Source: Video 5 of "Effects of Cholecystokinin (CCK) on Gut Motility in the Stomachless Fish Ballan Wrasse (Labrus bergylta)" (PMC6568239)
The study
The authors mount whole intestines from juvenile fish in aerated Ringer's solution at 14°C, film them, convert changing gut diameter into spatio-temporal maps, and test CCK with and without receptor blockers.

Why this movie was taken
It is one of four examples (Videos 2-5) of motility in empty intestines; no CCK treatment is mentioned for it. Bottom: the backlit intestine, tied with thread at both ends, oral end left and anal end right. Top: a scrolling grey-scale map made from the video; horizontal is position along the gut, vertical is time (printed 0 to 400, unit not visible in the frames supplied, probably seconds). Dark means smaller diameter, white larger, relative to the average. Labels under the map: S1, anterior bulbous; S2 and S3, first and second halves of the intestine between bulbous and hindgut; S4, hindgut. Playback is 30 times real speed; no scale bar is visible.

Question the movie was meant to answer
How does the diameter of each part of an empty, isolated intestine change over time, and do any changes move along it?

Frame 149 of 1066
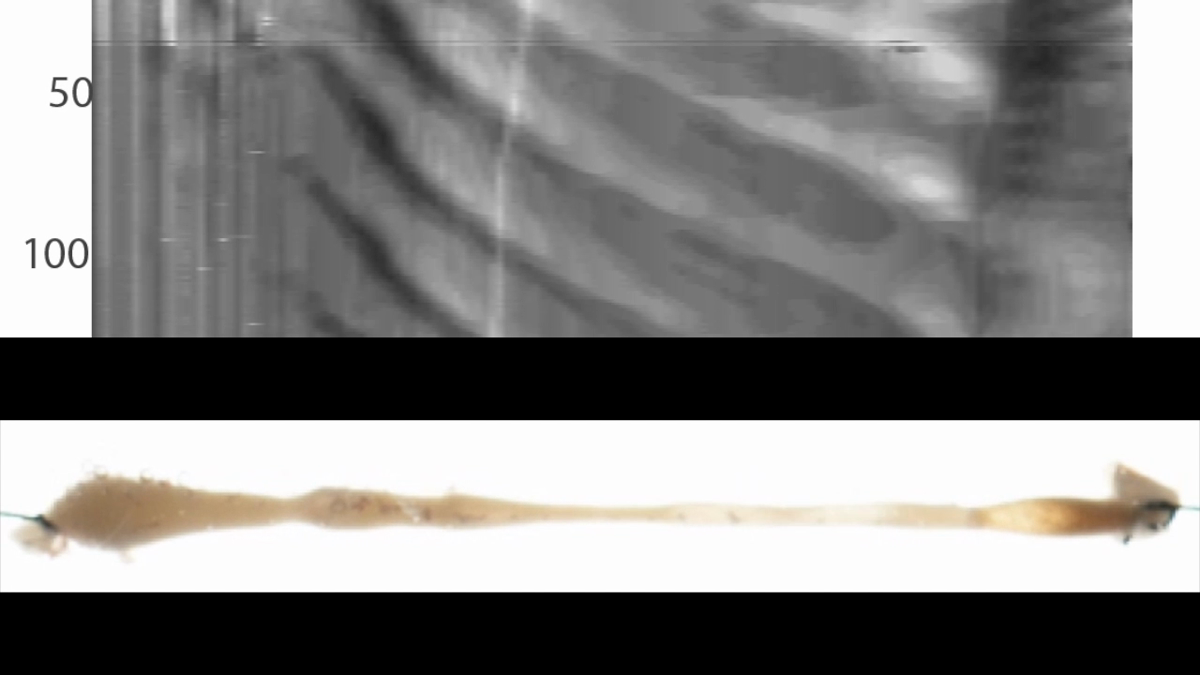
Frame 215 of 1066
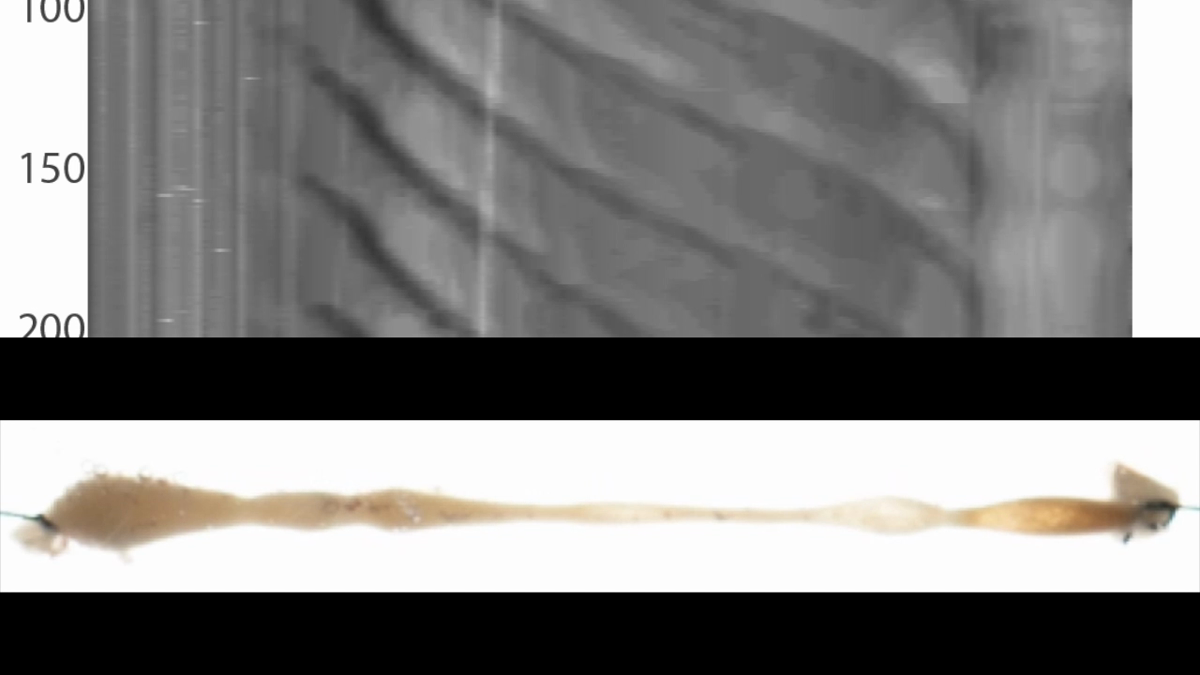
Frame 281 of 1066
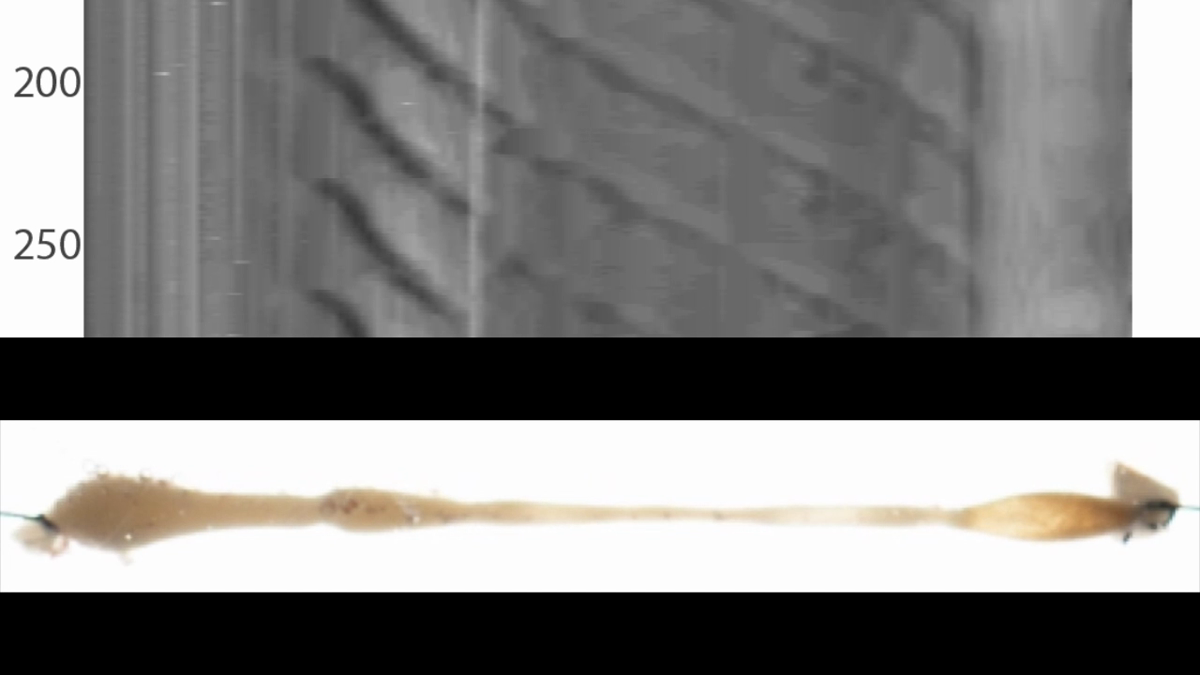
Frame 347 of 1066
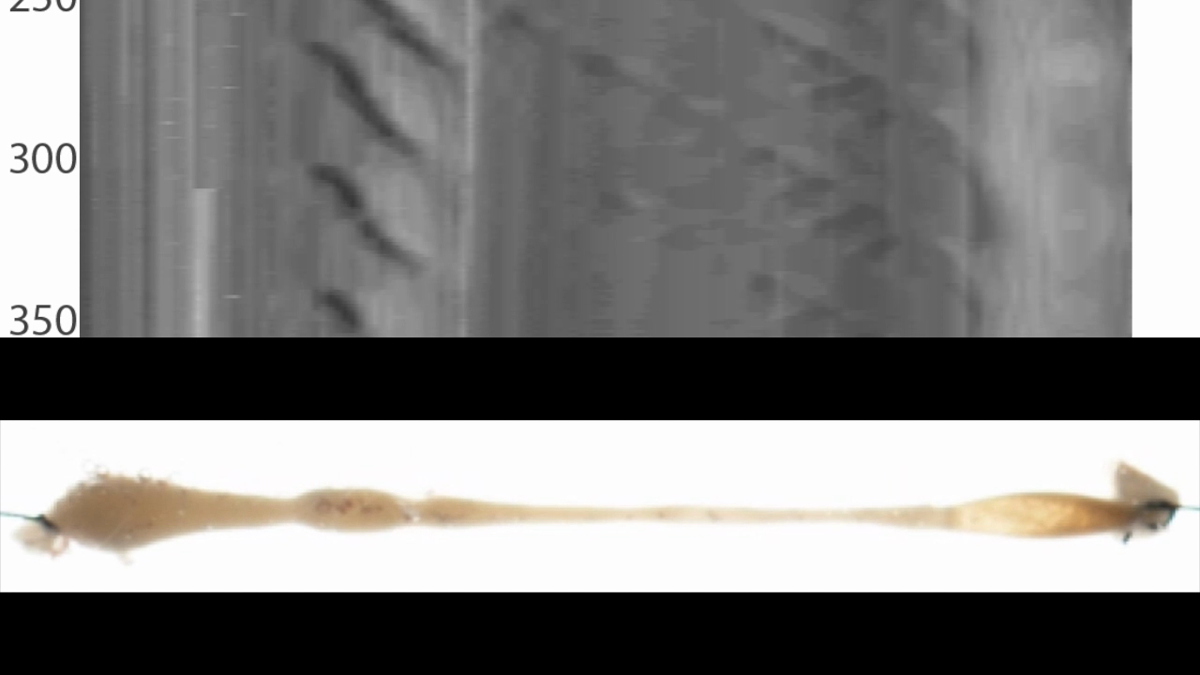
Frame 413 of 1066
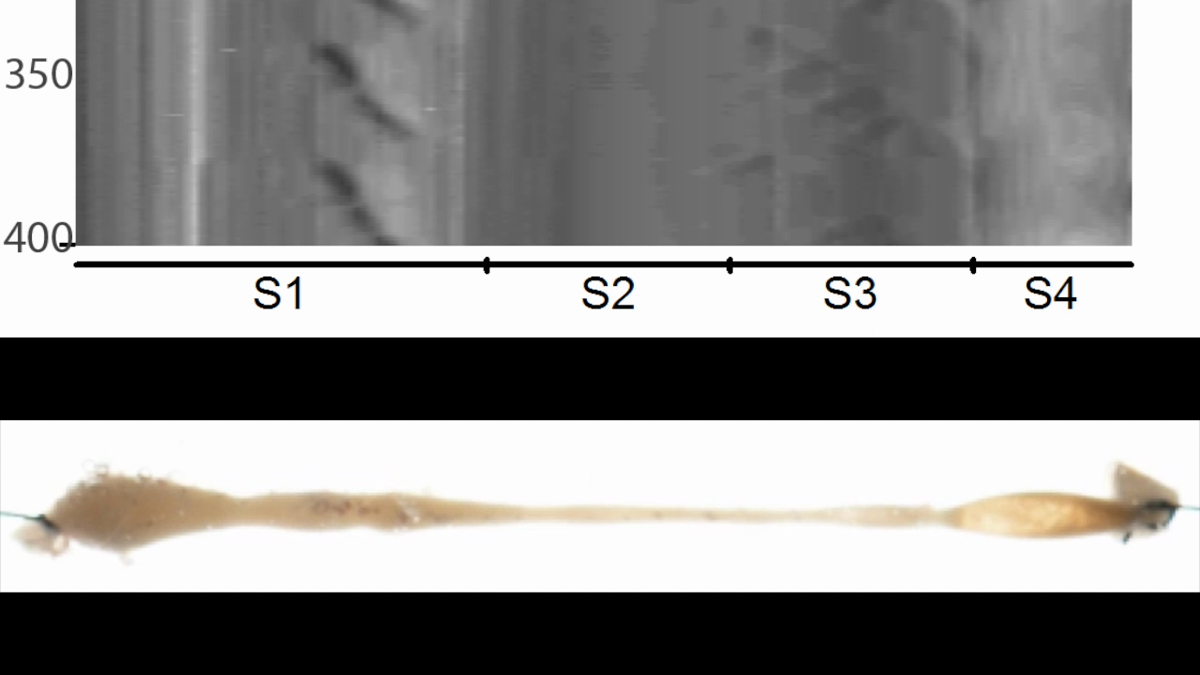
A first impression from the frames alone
A growing step in wave timing at a fixed wall landmark before visible propagation fails. Early bands cross the pale line almost smoothly. The band begun near 155 steps slightly there, and the next fades and seems to reappear in S2 as weak patches about 15 units later. Later ones do not clearly cross. Inference: an increasing delay before block would resemble decremental conduction across a weak junction, as known in other excitable tissues. The line probably marks a real wall feature, so the border may be an anatomical coupling boundary. Only two or three waves show this, so it is tentative.

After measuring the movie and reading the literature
Gut waves slow along their path, then fade
In one isolated wrasse gut, seven successive contraction waves each took longer to travel down most of the gut, and the extra lag seen at one spot in two of them was made up just beyond it, so it does not show a weak junction there.

What cannot be settled comes first. Nothing here measures conduction or coupling, no other movie has a comparable wave train (0 of 3), and I could not open the supplementary figure that plots this recording. The result is one gut.

The bulbous sends a ring contraction towards the hindgut every 32-36 s. The first reader saw, on the authors' map, a timing step growing at a pale line near the S1-S2 border before waves stopped crossing, and suggested a weak anatomical junction. I re-measured gut width in the live strip, which runs out of step with the map. The pale line is a filament on the gut edge that drifts 63 px; I used it as a moving reference.

The growing delay is real. Crossing from 40 px before to 40 px after the line lengthened from 14.9 to 23.4 s over seven waves. Two of the seven, waves 5 and 6, were later there than the earlier trend by 1.9 and 4.0 s. But they were early by 2.2 and 3.9 s over the next 60 px, so the lateness vanishes when the stretch is measured whole. Growth per wave was 5.9% before the border, 5.1% across it and 5.2% beyond it. A late patch that the wave front overtakes explains the step better than a junction that holds every later part back. Stretch of S2, about 10% at one speck, works the wrong way to cause slowing; S1 strain could not be tracked.

Some evidence favours the reader. The window at the line has the largest ratio of late to early transit (1.49), and visible waves give out close to it, abruptly between waves 5 and 6. The edge then retreats orally by about 50 px, so it is not pinned.

After the gap S3 still contracts: nine S1 beats can be paired with nine S3 beats, of which waves 7 and 8 bear on the gap. I first favoured silent passage. A prediction test goes against it: linear conduction misses those beats by 2.1 and 3.4 s, whereas S3 repeating its last 39.3-s interval misses by 0.1 and 0.8 s. No hidden wave 8 was found in S2. Two beats cannot decide, but an S3 rhythm of its own is at least as likely. Weakened contraction and a narrowed gut both reduce visibility.

The paper pools contraction statistics (Figures 5-7), and its border is an average length ratio. Growing lag with waning amplitude is known from small-intestine oscillator work (PMC7494877). This is a known kind of behaviour in one fish gut. A longer film or electrical recording would show whether S3 keeps count.

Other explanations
1. Decremental conduction at a weak S1-S2 junction. For: 2 of 7 waves late by 1.9 and 4.0 s at the line; fading starts nearby. Against: lateness repaid by +100 px, equal growth elsewhere, moving edge. About 15%. Border anatomy and electrical coupling untested.

2. What drives S3 after the gap (waves 7 and 8, 2 beats only):
 - S3 keeps its own rhythm. For: continuing from wave 6 at its last interval (39.3 s) predicts beats 7 and 8 to within 0.1 and 0.8 s. Against: started from waves 4 or 5 it misses by 3.7 and 6.2 s. About 45%.
 - Timing passes silently from S1. For: nine S1 and nine S3 beats can be paired. Against: the linear conduction trend of waves 0-6 misses by 2.1 and 3.4 s; a lag scan found no wave 8 in S2. About 30%. (38.)
 My first report favoured silent passage; this test goes against that.

3. Emptying hides contractions. For: relaxed width at +100 px falls 21.6 to 17.1 px, near its earlier trough (15.2-16.4). Against: at +40 px the trough widens 21.0 to 24.1, so contraction weakens too. Contributor, not sufficient.

4. Map artefact alone. Coarse sampling may exaggerate the gap (inference), but the patches persist in four width measures. Under 10%.

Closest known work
Nearest opened: PMC7494877 (passages): small-intestine contraction waves at points of low coupling; amplitude wanes and phase lag grows slowly, then fast, at repeated dislocations where waves end. Same: waning amplitude with growing lag, longer intervals anally. Differs: no lost beat in nine pairable beats here, and growth is spread along the gut. Left as new: only this example, one ballan wrasse gut.
PMC7877642 (opened by passages): same species, bolus-loaded guts; no border delay in the passages seen.
PMC4740389 and PMC5775268: abstracts only, oscillator model and review of slow-wave abnormalities.
PMC6568239: source, opened.

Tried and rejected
Author map alone: too coarse. First width extraction failed after frame 533 because the strip moves in the file; corrected. Hidden waves 8 and 9 in S2: lag scan found none, though it found waves 4-7 at +120..260 px. Silent passage as the favoured cause: linear prediction missed beats 7 and 8 by 2.1 and 3.4 s, free-run by 0.1 and 0.8 s. General backward motion inside patches: mixed signs. S1 speck and a second S2 point for strain: tracking lost them. Hard threshold unreliable in pale S3.

